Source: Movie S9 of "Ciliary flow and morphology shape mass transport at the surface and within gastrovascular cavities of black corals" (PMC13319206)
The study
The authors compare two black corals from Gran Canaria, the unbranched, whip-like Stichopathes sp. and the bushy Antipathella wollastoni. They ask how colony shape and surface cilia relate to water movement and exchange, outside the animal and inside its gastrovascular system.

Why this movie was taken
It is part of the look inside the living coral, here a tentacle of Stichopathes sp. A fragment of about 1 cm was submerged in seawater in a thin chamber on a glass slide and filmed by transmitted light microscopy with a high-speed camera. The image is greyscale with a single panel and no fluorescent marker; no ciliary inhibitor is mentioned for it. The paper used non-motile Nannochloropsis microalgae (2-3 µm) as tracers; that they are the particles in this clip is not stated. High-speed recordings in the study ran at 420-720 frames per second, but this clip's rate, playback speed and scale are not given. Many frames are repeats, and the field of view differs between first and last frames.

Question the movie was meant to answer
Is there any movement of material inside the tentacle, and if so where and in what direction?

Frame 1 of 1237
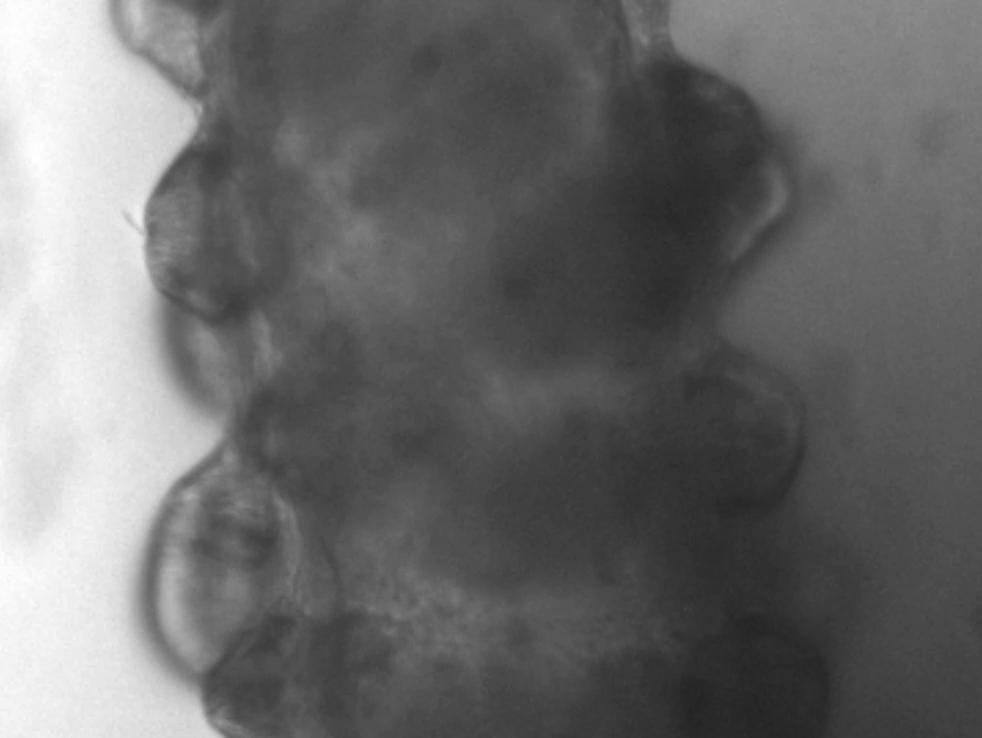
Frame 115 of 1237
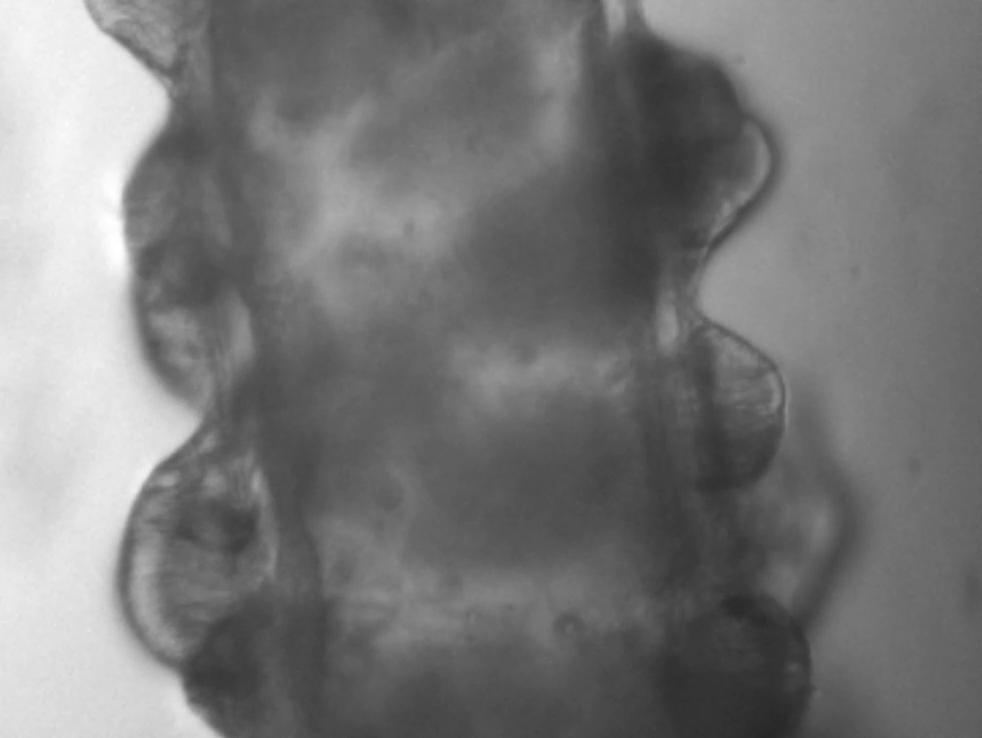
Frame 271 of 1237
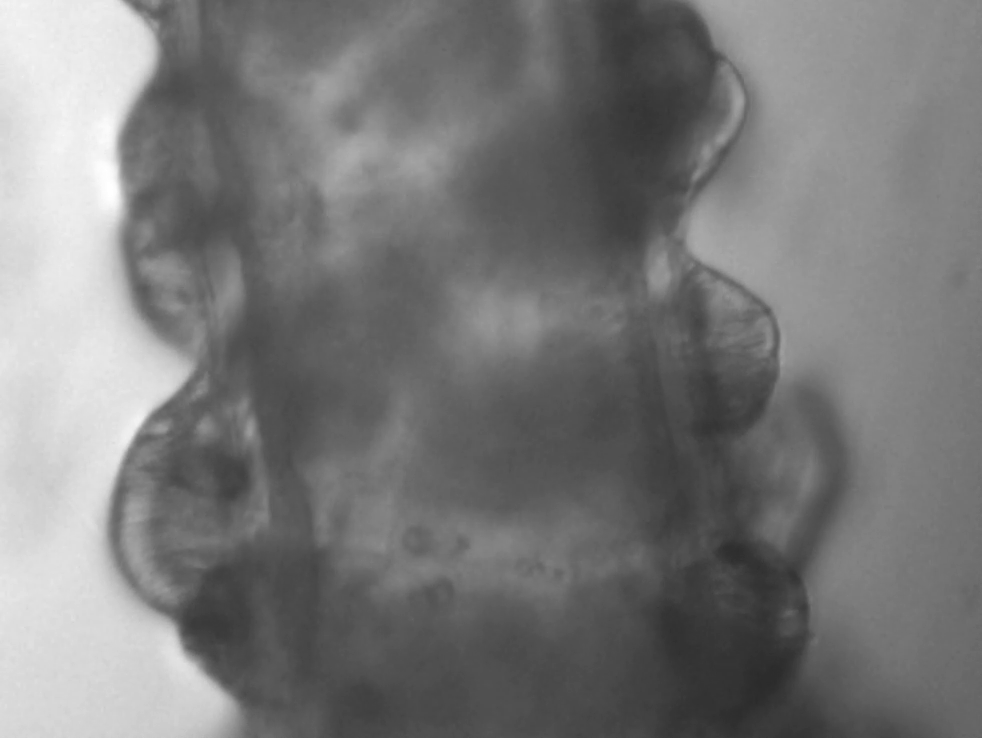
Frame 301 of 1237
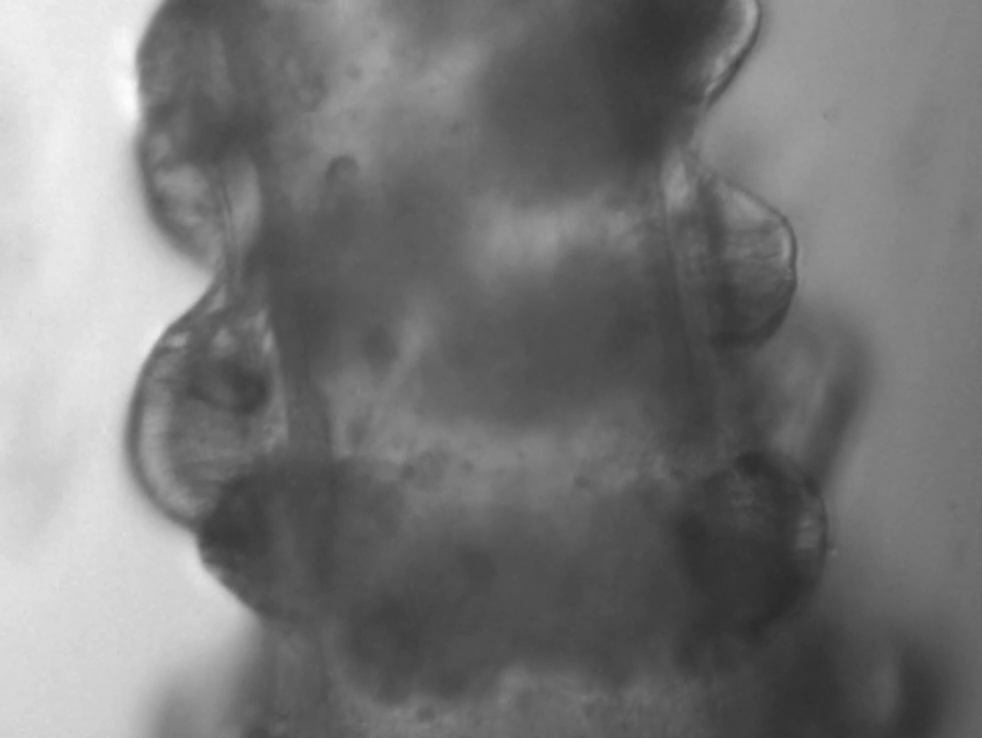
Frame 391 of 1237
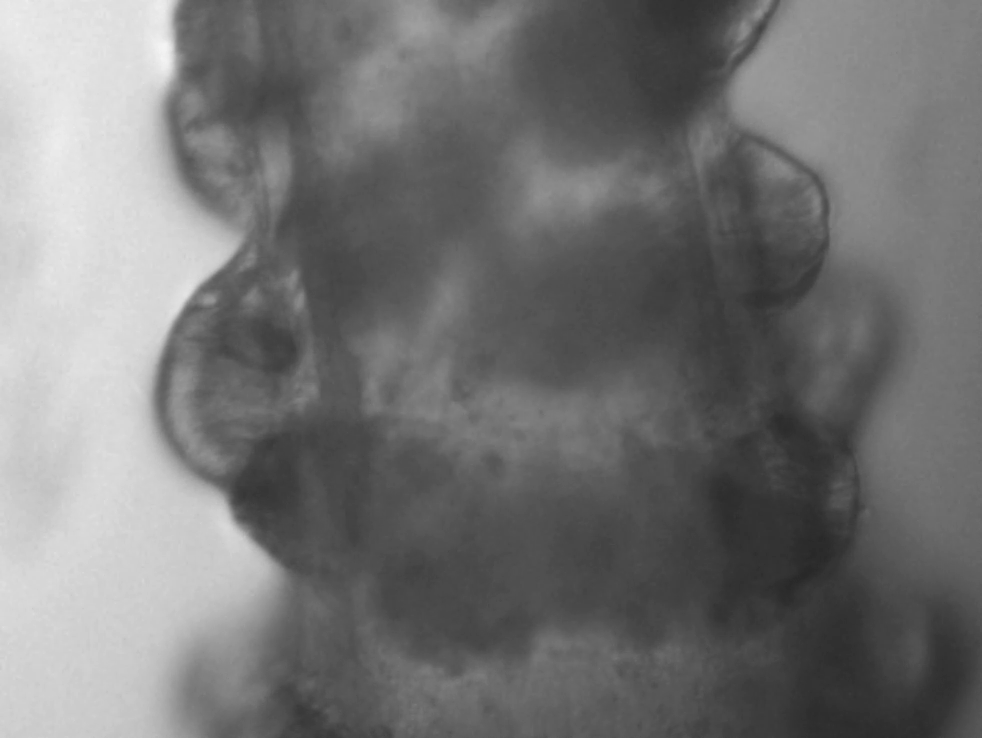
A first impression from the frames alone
Two opposed transport lanes coexist in one tentacle lumen. Seen: throughout the movie, loose bodies run along the midline toward the dark wart pair. Others slip the opposite way, more slowly, beside the near inner band, more weakly near the far one, and once as a blurred body at another depth (about 955-1050). The stream keeps its direction while the tentacle drifts both ways, and calibre hardly changes, so neither wall drift nor visible squeezing carries it. Knowledge: a tube closed at one end must balance inflow with outflow. Inference: a tentacle without any visible partition can exchange fluid with the gastric cavity continuously, through counter-flowing lanes rather than through tidal contraction.

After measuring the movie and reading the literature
Coral tentacle carries particles both ways at once
Inside one filmed black coral tentacle, many particles run quickly one way along the middle while fewer, slower ones go back the other way, mostly near one side wall; the source paper already reports the two-way flow but not where each direction runs.

What cannot be tested comes first. The clip has no inhibitor, no depth, no scale, and neither tip nor base in view. So the cause of the flow, zero net flux and exchange with the gastric cavity remain inference.

What is seen: in one Stichopathes tentacle, two directions of transport coexist. After registration to the tentacle, 84 of 100 lumen tracks run toward the dark wart pair (median 11.5 px per three frames) and 16 run back (median 4.4), with both directions in all five steady stretches. Shuffled frames give no tracks. Over the same frames in which back-moving bodies travelled 15-95 px, the inner bands moved at most 8 px, so drift and tissue movement do not make them. Some may still be particles in the water above or below, which moves the same way; 16 is an upper bound.

The tidy two-lane picture holds only partly. Back tracks are enriched beside the walls (12 of 28 in the outer fifths, 4 of 72 in the middle), but most outer tracks still run with the stream. The return is lopsided: 7 of 10 far-wall tracks go back, against 5 of 18 near-wall tracks. The first reader had the near side as stronger; the counts say otherwise, with hand-drawn edges as a caveat. A few bodies seem to pass between lanes, yet a strict search found no complete turn.

The best reading is wall cilia driving a recirculation in a tube closed at one end, possibly one-sided. Other movies support it little. S7 shows opposed directions in canals. In A. wollastoni S8, with the tip in view, the mid-lumen runs baseward in three of three windows, but no return lane appears inside. S10 was not resolved.

The central claim is already printed: the paper says bidirectional flow was observed in Stichopathes tentacles, and the Fig. 7 legend cites S7-S9 for it. The review file repeats it, and Fig. S6 adds only a still of another species. What the paper leaves out is the position and speed of each direction. The principle of two-way flow in a closed ciliated channel is established in the zebrafish central canal, and a jellyfish separates opposed flows with a partition. This is therefore a quantified detail of a reported result. Focal stacks including the tip, a known time base and a ciliary inhibitor would decide the mechanism.

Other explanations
1. One-sided circulation (cilia stronger or only on one wall, or a return layer mainly at the far wall); a form of the best reading, and the counts by side favour it over an even ring: about 35% of the 60%. Against: near-wall back tracks exist (5), and lateral position may be distorted by viewing angle and hand-drawn edges.
2. Back-moving bodies partly lie in outside water above or below the tentacle, about 15%. For: outside particles run up on both sides and depth is unknown, so 16 is an upper bound. Against: enrichment beside the inner bands. Not excluded for any single track.
3. Hidden septum or fold separating two ducts, about 12%. For: oblique bands cross the lumen; depth unresolved. Against: some tracks in D leave the midline for the near wall, one B body rises slightly then descends; a strict search found no complete turning track, so this counter-evidence is weak.
4. Slow contraction or volume change, about 10%. Against: direction constant while drift reverses. Calibre was not measured and both ends are out of view.
5. Registration, repeated frames, fixed camera pattern or tissue movement, about 3%. Against: shuffled null 0, bands move at most 8 px while back tracks move 15-95 px.

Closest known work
PMC13319206 (opened; source, nearest): same movie and same two-way flow. Left as new: where in the lumen each direction runs, their unequal speeds, and the lopsided return, in one tentacle.
PMC6989091 (opened in passages): zebrafish central canal, wall cilia in one closed channel give simultaneous two-way flow with net flow zero, from cilia on one wall. Same principle, tested there; different animal and no test here.
PMC9352040 (opened in passages): Rhizostoma jellyfish, opposed flows in physically separated hemi-canals; differs by its partition.
PMC13111671 (opened in passages): cnidarian surface currents; cites directional cilia-driven internal flow in octocorals and hydroids (Harmata 2013, not opened).
Summary only: PMC11658467 (flatworm, sequential two-way flow by contraction), PMC4659590 (hydroid flow abolished by a myosin inhibitor).

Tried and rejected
Even core-and-ring layout: narrowed after counting by side. Return lane in S8: looked for in 3 windows at 3 positions; tipward vectors occur only at the lowest rows near the tip, which I judged by eye to lie outside the wall; weak opposite vectors near the tip in a check did not hold up. S10 profile: unusable. Turning tracks: strict search found none; V shapes in kymographs may be two bodies crossing. Tip/base from lumen width: only judged by eye, unreliable. Flux balance: not possible without depth. Checks returned no output and support nothing.

